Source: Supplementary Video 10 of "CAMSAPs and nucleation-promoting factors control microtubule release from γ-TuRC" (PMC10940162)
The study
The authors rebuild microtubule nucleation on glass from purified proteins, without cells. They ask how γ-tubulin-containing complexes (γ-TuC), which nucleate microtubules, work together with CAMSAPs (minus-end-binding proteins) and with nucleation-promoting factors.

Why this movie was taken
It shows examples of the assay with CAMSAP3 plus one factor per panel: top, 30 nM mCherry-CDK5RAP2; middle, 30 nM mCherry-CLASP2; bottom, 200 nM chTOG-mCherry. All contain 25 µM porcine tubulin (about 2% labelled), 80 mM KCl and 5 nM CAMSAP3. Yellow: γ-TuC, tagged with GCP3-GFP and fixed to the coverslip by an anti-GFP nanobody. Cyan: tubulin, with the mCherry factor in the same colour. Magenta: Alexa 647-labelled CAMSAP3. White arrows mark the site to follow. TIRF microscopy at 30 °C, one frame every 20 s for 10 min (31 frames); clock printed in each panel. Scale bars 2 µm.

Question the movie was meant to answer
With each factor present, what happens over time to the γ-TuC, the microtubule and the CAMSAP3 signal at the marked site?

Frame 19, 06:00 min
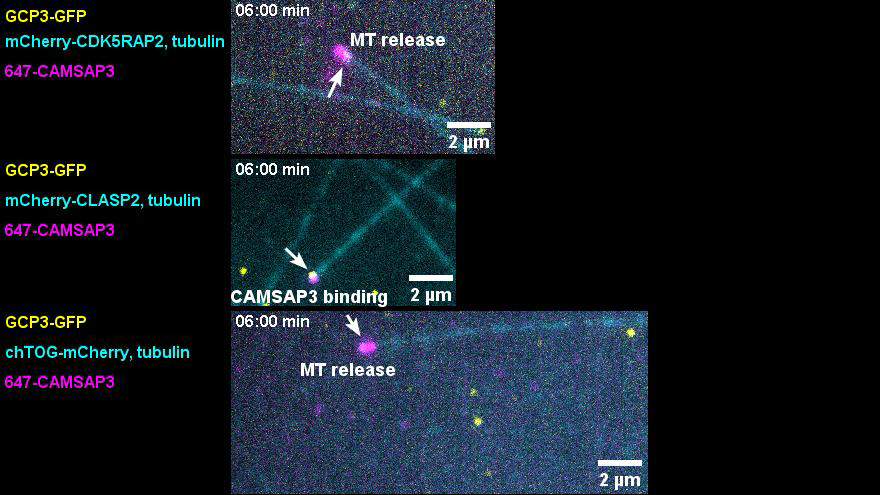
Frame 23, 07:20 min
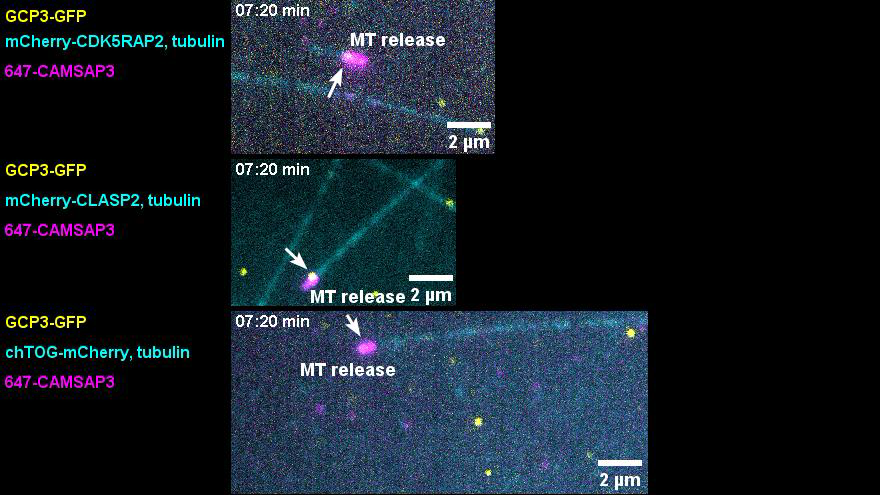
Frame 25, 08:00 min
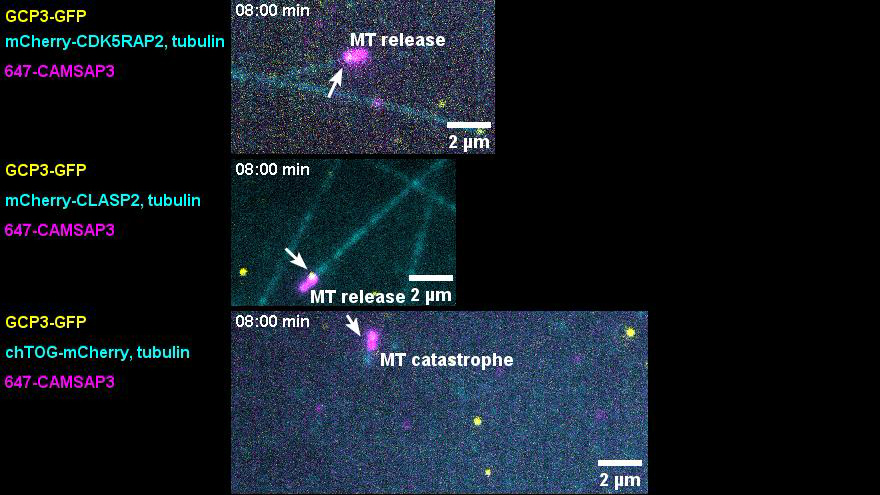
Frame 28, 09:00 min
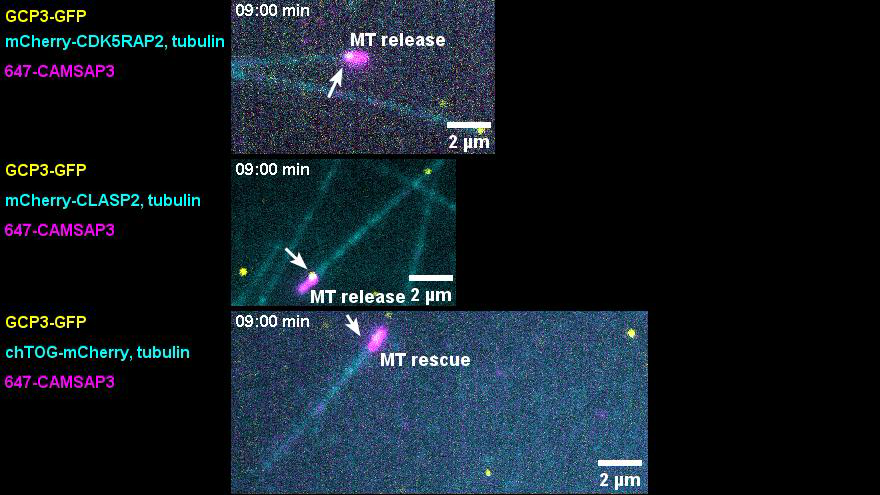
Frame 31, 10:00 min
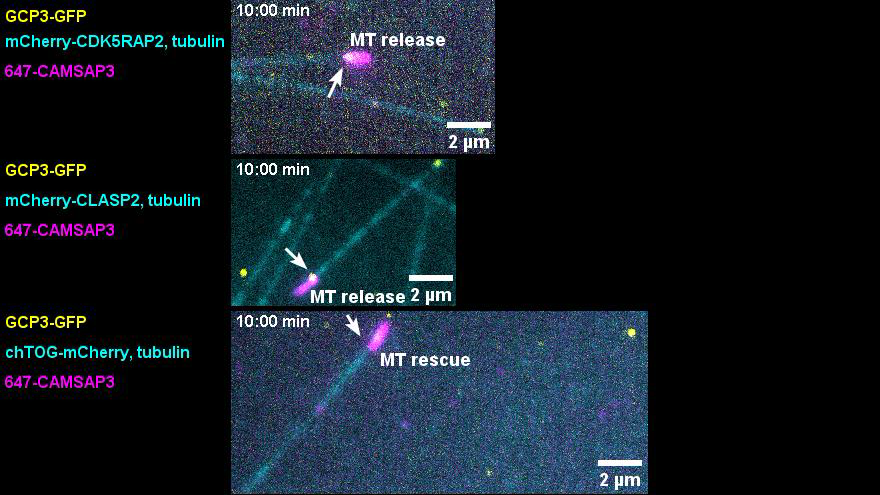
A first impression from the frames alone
Released CAMSAP3-coated stub swivels to opposite sides of a fixed γ-TuC signal and regrows instead of diffusing away. Seen: after lattice loss at 07:00 the patch lies on the opposite side of the compact signal, flips back at 07:40 and again at 08:00, then stays put while polymer grows out of the other side. Inference: the template may let the minus end grow past it yet still hold the side of the lattice, so 'release' would mean uncapping without detachment. The pivot lying at the plus-end edge of the CAMSAP3 patch fits a side tether at the original minus-end position. A surface-stuck lattice point or a CDK5RAP2 bridge could do the same.

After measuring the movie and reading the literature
Released microtubule stub swivels at its birth site
After its starting end outgrew the nucleating complex, one microtubule stayed pinned at its birth site, flipped to opposite sides of that point and regrew, but what pins it is untested, and a second microtubule in the same movie changed direction in the same way after the complex's signal had vanished.

A γ-tubulin complex caps and anchors the minus end of the microtubule it makes. CAMSAP3 can bind there, let the minus end grow, and so 'release' the microtubule. The question is whether release in the CDK5RAP2 panel means leaving. What holds the stub cannot be tested here: there is no anchor cleavage and no unsaturated separate channels. The one available test, reorientation without GCP3, went against a required γ-TuC tether.

The observation itself holds, at one of three marked sites. Before 06:40 the polymer points lower right and the CAMSAP3 patch upper left. At 07:00 and 07:20 they have changed places; at 07:40 they swap back; from 08:00 the patch lies right and polymer grows left. Polymer direction goes 325°, 155°, 160°, 310°, 200°, 180°, with the patch always opposite. Patch axes from seventeen frames cross within 1.2 px of one point, 130-150 nm from the earlier GCP3 spot. Drift is far too small to explain this.

Two limits apply. Loss of the old lattice before the first flip is not shown, because the crop hides the far left. And direction also changed before release, between 02:00 and 03:00, so reorientation is not unique to released ends.

The pivot spot cannot be named: magenta is saturated and cyan carries both tubulin and CDK5RAP2. The paper's GCP3 inset at 08:00 shows only a faint smudge.

In the chTOG panel GCP3 signal collapses between 02:40 and 03:00, which the authors read as loss from the glass. The CAMSAP3-coated microtubule remains. After catastrophe at 08:00 it regrows in a new direction, along a line about 40 nm from the lost GCP3 position. At this one site, retention and reorientation did not need detectable GCP3; untagged remnants are not excluded.

Other movies are mixed. None of five shows the full swivel. Released lattice stays near its γ-TuC in four of five. SV4's microtubule floats away. One SV3 lattice slides up to about a micrometre relative to its γ-TuC and returns, while the other keeps its patch base there. In SV6 the patch bends about the γ-TuC while the complex makes a second microtubule.

I favour an unidentified surface contact near the nucleation site (about 50%); a γ-TuC side-grip and a CDK5RAP2 bridge are each about 15%. The paper already says some released microtubules stay attached to glass near their γ-TuC, and Fig. 5c shows two orientations of this event without comment. I found the swivel described in none of the passages read. It is a real but modest detail.

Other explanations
1. γ-TuC side-grips the lattice after uncapping, the reader's reading (about 15%). For: pivot within about 150 nm of GCP3 at the plus-end edge of the patch; in SV6 the patch bends about the γ-TuC while that γ-TuC nucleates MT2. Against: chTOG reorientation without GCP3 signal, sliding lattice in SV3, floating away in SV4, only faint GCP3 at 08:00.
2. CDK5RAP2 bridge (about 15%). For: the paper says CDK5RAP2 has some microtubule affinity. Against: CDK5RAP2 is absent in the chTOG panel; mCherry at the pivot cannot be identified.
3. Incomplete release, a partial ring or a few protofilaments still holding (about 10%). For: the authors label this site incomplete γ-TuRC with dim GFP. Against: the same chTOG evidence.
4. Old patch and a newly nucleated microtubule are separate objects (about 10%). For: re-nucleation beside a released microtubule occurs in SV6, and direction changed before release here too. Against: patch and polymer are collinear and opposite at each flip.
5. Drift or repeated frames: excluded.

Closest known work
PMC10940162 (source paper, passages and Fig. 5 opened) is the nearest: same event, retention near the γ-TuC attributed to glass, floating away, and rescue from a CAMSAP3 stretch. Left as new: the repeated flips about a near-point and regrowth in new directions, at one site, plus one reorientation after GCP3 loss.
PMC10450741 (passages opened): KIF2A and spastin release microtubules from surface γ-TuRC, which then treadmill; no swivel in the passages read.
PMC9930161 (keyword passages): γ-TuRC capping; no swivel or side-tether passage found.
PMC11870475, PMC12273628, PMC11903878, PMC11099078: abstracts only, no post-release side tether mentioned.
General knowledge, not searched: filaments pivoting about a single surface contact are familiar in gliding and tether assays.

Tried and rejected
Unmixing yellow under the patch: saturation creates false yellow there (in chTOG yellow rises with magenta after GCP3 is gone). First chTOG measurement clipped the site, redone in a check. First angular script failed, redone in a check. Distance from green peak to patch was not used as proof of a GCP3 pivot, because green contains cyan. SV3 frame 18 in a check is a label error, ignored. The CLASP2 site and SV7/SV8 were judged by eye, not tracked.

